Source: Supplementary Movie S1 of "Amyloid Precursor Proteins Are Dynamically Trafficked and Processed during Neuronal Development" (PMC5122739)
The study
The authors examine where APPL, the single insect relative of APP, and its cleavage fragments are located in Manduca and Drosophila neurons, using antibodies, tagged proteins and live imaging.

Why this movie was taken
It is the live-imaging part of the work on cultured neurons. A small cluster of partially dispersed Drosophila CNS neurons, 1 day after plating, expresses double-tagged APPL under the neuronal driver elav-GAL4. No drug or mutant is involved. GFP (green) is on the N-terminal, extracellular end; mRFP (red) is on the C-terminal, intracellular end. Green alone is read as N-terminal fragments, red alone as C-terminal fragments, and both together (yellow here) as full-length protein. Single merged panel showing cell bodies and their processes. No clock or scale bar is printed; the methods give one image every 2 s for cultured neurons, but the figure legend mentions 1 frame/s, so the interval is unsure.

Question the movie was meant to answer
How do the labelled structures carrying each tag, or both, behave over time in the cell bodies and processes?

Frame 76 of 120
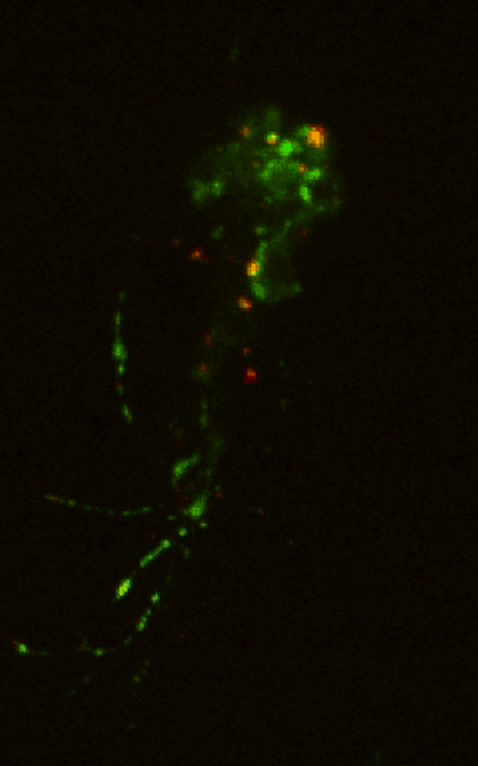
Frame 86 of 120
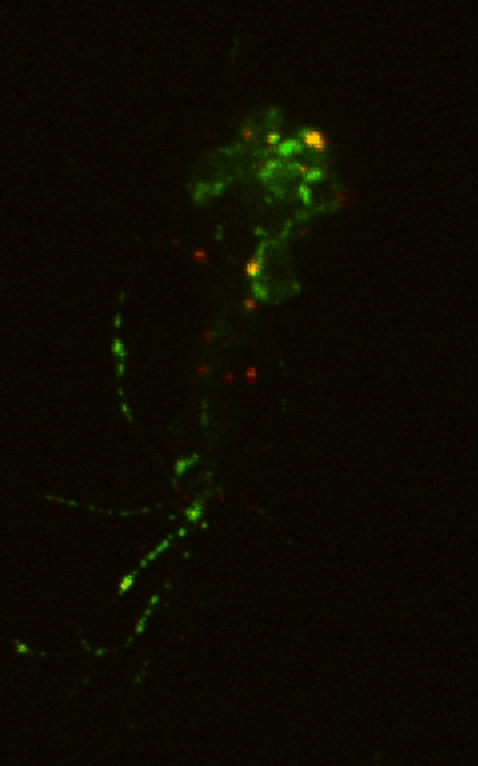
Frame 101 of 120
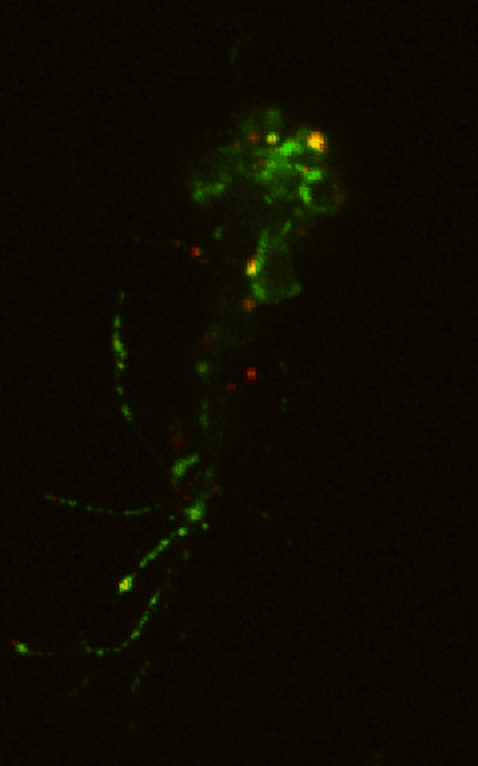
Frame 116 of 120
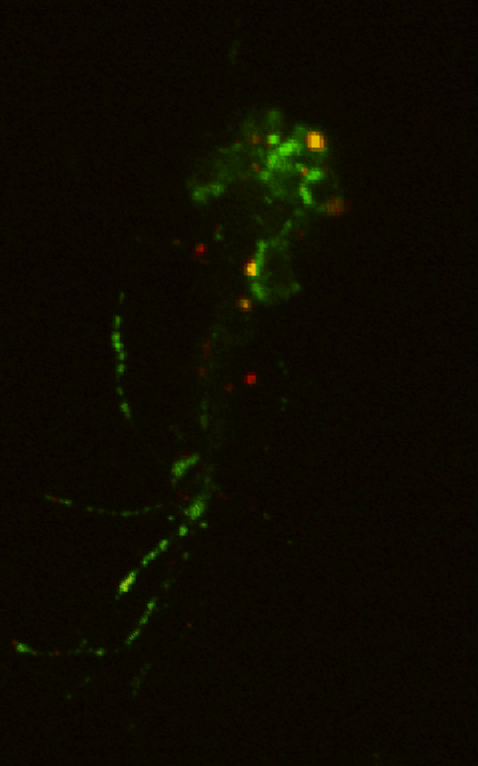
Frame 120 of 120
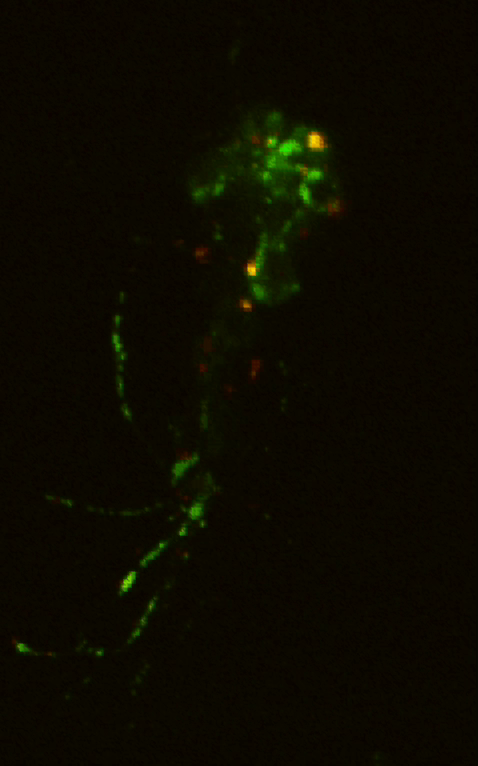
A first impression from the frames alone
An mRFP-only body appears at the cell edge, gains GFP within a few frames, then broadens and dims. Seen: only a faint haze is present at frame 101. A compact body with mRFP but little GFP is there at frame 103. By frame 106 it has shifted along the rim, gained clear GFP and put out an inward tail. From frame 113 it is a broad, dim, mixed-tag patch. The GFP gain seems too fast for new synthesis. Established: the N-terminal tag faces the organelle lumen or the outside, and GFP is dimmed by acid much more than mRFP. Inference: an acidic compartment could hold hidden N-terminal label that is unmasked when its lumen is neutralised, for example by fusion with the plasma membrane or with a less acidic endosome. If so, mRFP-only puncta are not always C-terminal fragments, which affects the main reading of the movie. Alternatives are contact with a GFP-bearing carrier or movement through focus. Focus alone explains the changed tag ratio poorly unless the two channels focus at different depths.

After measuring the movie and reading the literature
Red body briefly gains, then loses, green
A red body at the edge of one fly nerve-cell cluster turned orange for about six frames and then lost the green again, which fits mixed or touching carriers moving past at least as well as an acidic compartment being neutralised, and a small delay between the two colour images explains only part of it.

The decisive tests of the proposed mechanism, a change of pH and a z-stack, cannot be run here, and the timing explanation I first favoured came out weaker when tested event by event.

In double-tagged APPL, GFP marks the outer end and mRFP the inner end. The first reader saw a red body on the rim of a cell cluster acquire green, and suggested that neutralising an acidic compartment had revealed hidden GFP. The body is real. Red excess goes 9, 47, 114, 146 over frames 101-104, while green goes 0, 0, 10, 56. The description stops too early, however: at frames 110-111 green at the red peak has gone although red is still 71-84. Pooled green/red runs 0.12, 0.29, 0.17 and 0.08 over frames 102-103, 104-109, 110-113 and 114-120. The late patch is mostly red. Of seven bouts of red at this rim, two gained green, both red first; a bright one at frames 11-16 did not (grouping mine).

Could the colours simply be recorded at different times? Partly. Red resembles the next green frame more than the previous one in 46 of 51 tiles of this movie, 113 of 120 of S2 and 81 of 81 of S3, and background in this movie lacks that asymmetry. A half-frame delay fits the body best and predicts the weak summed green at frame 103. But among individual onsets elsewhere in the movie red is first in only 45 of 93, and in 57 of 92 offsets, so the usual delay is small. Nor does delay explain too much green at frame 107, too little at 110 and 118-120, or green leaving before red in the main event.

A body with a GFP-bearing and a red-rich part passing through the plane, or brief contact between two carriers, fits the rise and fall and the two-lobed shape. Neither is shown: no separate carrier is resolved. Different focal depths may add to it, though other puncta show no general rule. Unmasking remains possible at about 10%; it needs a second step to remove the green.

Red-only acidic vesicles are known in fly neurons with a pH-sensitive probe (PMC7723294), and colour errors from non-simultaneous imaging are known too (PMC3984138). The source figures viewed (9, 10, 11, S1, S2) and passages read do not report this event. What remains is one ambiguous event with ordinary explanations.

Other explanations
1. Contact with, then separation from, a distinct GFP-bearing carrier (about 20%). For: transient G/R, two lobes, stable red-only punctum at f11-16. Against: no separate GFP carrier is resolved arriving. It is hard to distinguish from the leading reading. 
2. Channel delay alone (about 7%). For: the movie-wide bias and the f103 summed green (predicted 4140, observed 4337). Against: 45 of 93 onsets, and the later loss of green. 
3. Different focal depth of the two channels as sole cause (about 12%). For: GFP is seen while the body is compact and lost when it is broad. Against: other tracked puncta show no general rise of G/R with red brightness; f11-16 is compact and still GFP-poor. 
4. GFP unmasked by neutralisation or fusion (about 10%). For: EGFP is acid-sensitive (established), the gain is fast, and delay alone does not explain it. Against: green is lost again within about six frames, so a second change (re-acidification, or release and diffusion) is needed, and no spreading green cloud was seen. 
5. Codec alone (about 1%): unlikely for a large bright body lasting many frames.

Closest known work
PMC7723294 (opened, passages) is nearest: a pHluorin/mCherry membrane probe in fly neurons loses green in acidic vesicles, so red-only can mean acid. It also has double-tagged APPL with the tags reversed (mCherry outside, GFP inside). Differs: no regain of green in the passages read. What is left as new is one unexplained transient regain on one body. 
PMC3984138 (opened, passages): non-simultaneous two-channel imaging of moving vesicles upsets colocalisation; same caution, different cargo. 
PMC3931630 (opened, passages): acid quenching and tag cleavage in lysosomes; not APPL. 
PMC2868040 (opened, passages): tagged APP is enriched in lysosomes; mammalian cells. 
PMC4207750 (abstract only): acid sensitivity of green tags in tandem green/red LC3.

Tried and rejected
Channel delay as the main explanation: dropped after the event-level test, with red first in 45 of 93 S1 onsets. S2 onsets 64 of 114 (mean 0.07, CI -0.12 to 0.27), S2 offsets 87 of 124 (0.30), S3 onsets 294 of 498 (0.13), S3 offsets 336 of 548 (0.18): small on average. Repeated frames or splice: none in S1; S3 holds each image twice, so every second frame was used. Static channel shift of about 0.7 px: correcting it does not alter the fit. First event-triggered averages: normalisation unstable, not used. Neck punctum near (249,301): G/R drifts from about 0.15 to about 0.6 but sits in a crowded region and falls and rises again; not counted as a second case. Moving-puncta displacement: green trails red in 69% of 413 pairs, slope only 0.15, again less than half a frame.

